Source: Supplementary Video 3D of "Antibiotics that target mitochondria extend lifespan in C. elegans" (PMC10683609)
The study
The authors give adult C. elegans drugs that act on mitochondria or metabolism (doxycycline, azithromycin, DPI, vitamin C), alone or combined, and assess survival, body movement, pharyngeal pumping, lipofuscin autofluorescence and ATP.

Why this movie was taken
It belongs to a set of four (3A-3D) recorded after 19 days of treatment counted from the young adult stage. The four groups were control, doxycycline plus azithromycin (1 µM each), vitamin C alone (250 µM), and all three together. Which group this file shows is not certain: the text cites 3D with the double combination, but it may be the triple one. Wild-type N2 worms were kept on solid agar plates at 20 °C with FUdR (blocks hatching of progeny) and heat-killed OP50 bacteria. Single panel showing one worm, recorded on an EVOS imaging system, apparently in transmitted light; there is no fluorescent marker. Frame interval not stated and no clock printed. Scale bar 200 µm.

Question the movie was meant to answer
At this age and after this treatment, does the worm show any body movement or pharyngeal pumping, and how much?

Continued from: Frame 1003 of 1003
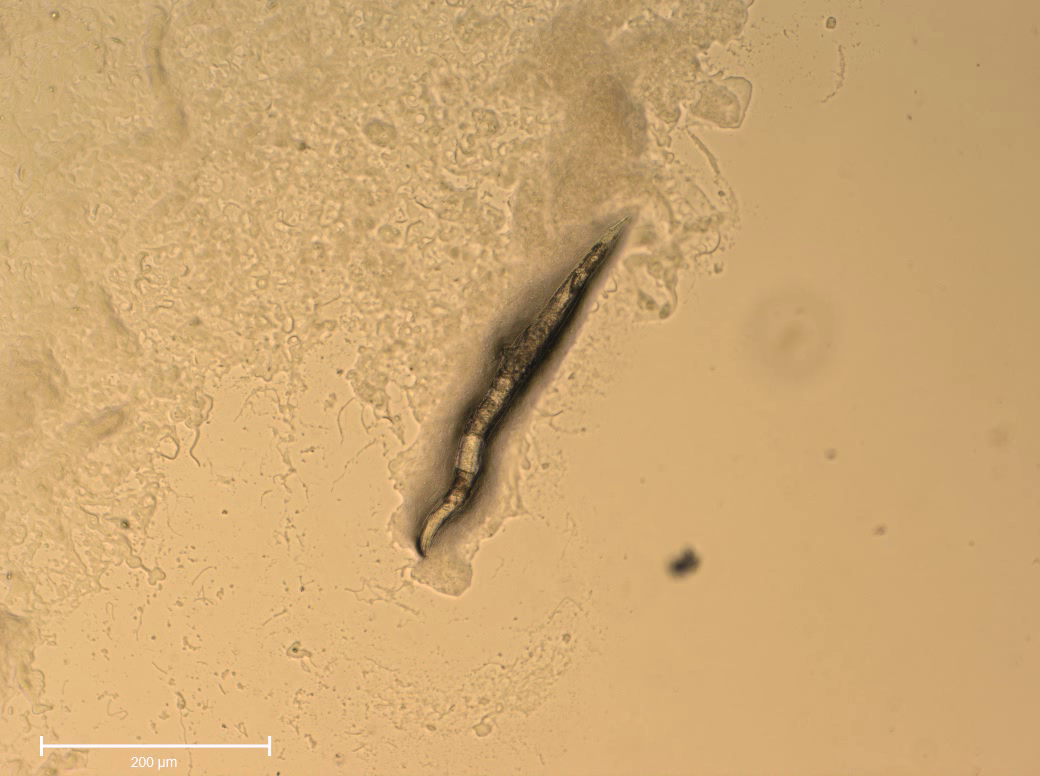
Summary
In C. elegans, motor neurons excite lengthwise body-wall muscle. One-sided contraction bends the body and two-sided contraction shortens it, while internal pressure and elastic cuticle restore length. In this old worm only the head and neck repeatedly use this system; the head is identified by its pharynx and grinder. Times are frame numbers, since no interval is given. The head hooks toward the side of a mid-body bulge early in frames 1-49, is released just before 109 and goes on extending to about 145. It withdraws by 193, extends and retracts again by 310, then builds a hook by 373 that it holds until shortly before 478. It stays extended to about 548, then withdraws and curls to the opposite side by 610-673, and extends by 697. From about 716 it shortens gradually until after 805, turning back to the bulge side, and holds past 877. Release comes in stages up to about 943; a new curl to the opposite side forms by 985 and persists at 1003. The neck bows with some pulls and gut contents near the tail slip a few micrometres, but the middle of the trunk stays almost still and no bend travels backward. Muscle relaxation and elastic recoil probably explain the extensions, though opposing muscle could contribute.

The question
Body movement is clear: the worm is alive and repeatedly bends, withdraws and extends its head, as frames 1, 373, 673, 877 and 1003 show. Its amount is small, with tip movements of roughly 5-12 µm by a printed scale that probably understates size, and there is no crawling wave or forward progress. In the companion recording 3C, by contrast, the worm crawls. Without a frame interval, I cannot give a rate. Pumping was not detected: the grinder is visible, and in the stretches where the head is held still it makes no stroke of about 1 µm or more. Smaller strokes, or strokes between frames, could be missed, so this is weaker than proof that pumping had stopped. One worm of uncertain treatment group cannot show a drug effect.

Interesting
First, the head bends to both sides, and it usually shortens slowly, holds, and then extends faster. Dorsal and ventral head muscle are thus probably both usable, and the holds could mean prolonged motor drive or slow calcium clearance in old muscle. I am confident of the two directions and the holds, not the cause; muscle calcium imaging with optogenetic silencing of motor neurons could test it.

Second, bending stops near the large clear gut compartment. The trunk may have lost muscle function or innervation, or may only be resting. Confidence in the boundary is good, in its cause low. Touch, direct optogenetic muscle stimulation and labelled sarcomeres and synapses would separate these possibilities.

Third, gut contents near the tail slip about 3 µm toward the head after 478 and again by 2-3 µm between about 840 and 915, returning each time, while the mid-trunk stays still. Local contraction near the tail, perhaps a remnant of the defecation cycle, or pressure from the moving head could do this; the shifts do not match the head movements consistently, no expulsion is seen, and tilt is possible, so confidence is low. Fluorescent gut and cuticle markers, followed in three dimensions, could test this.

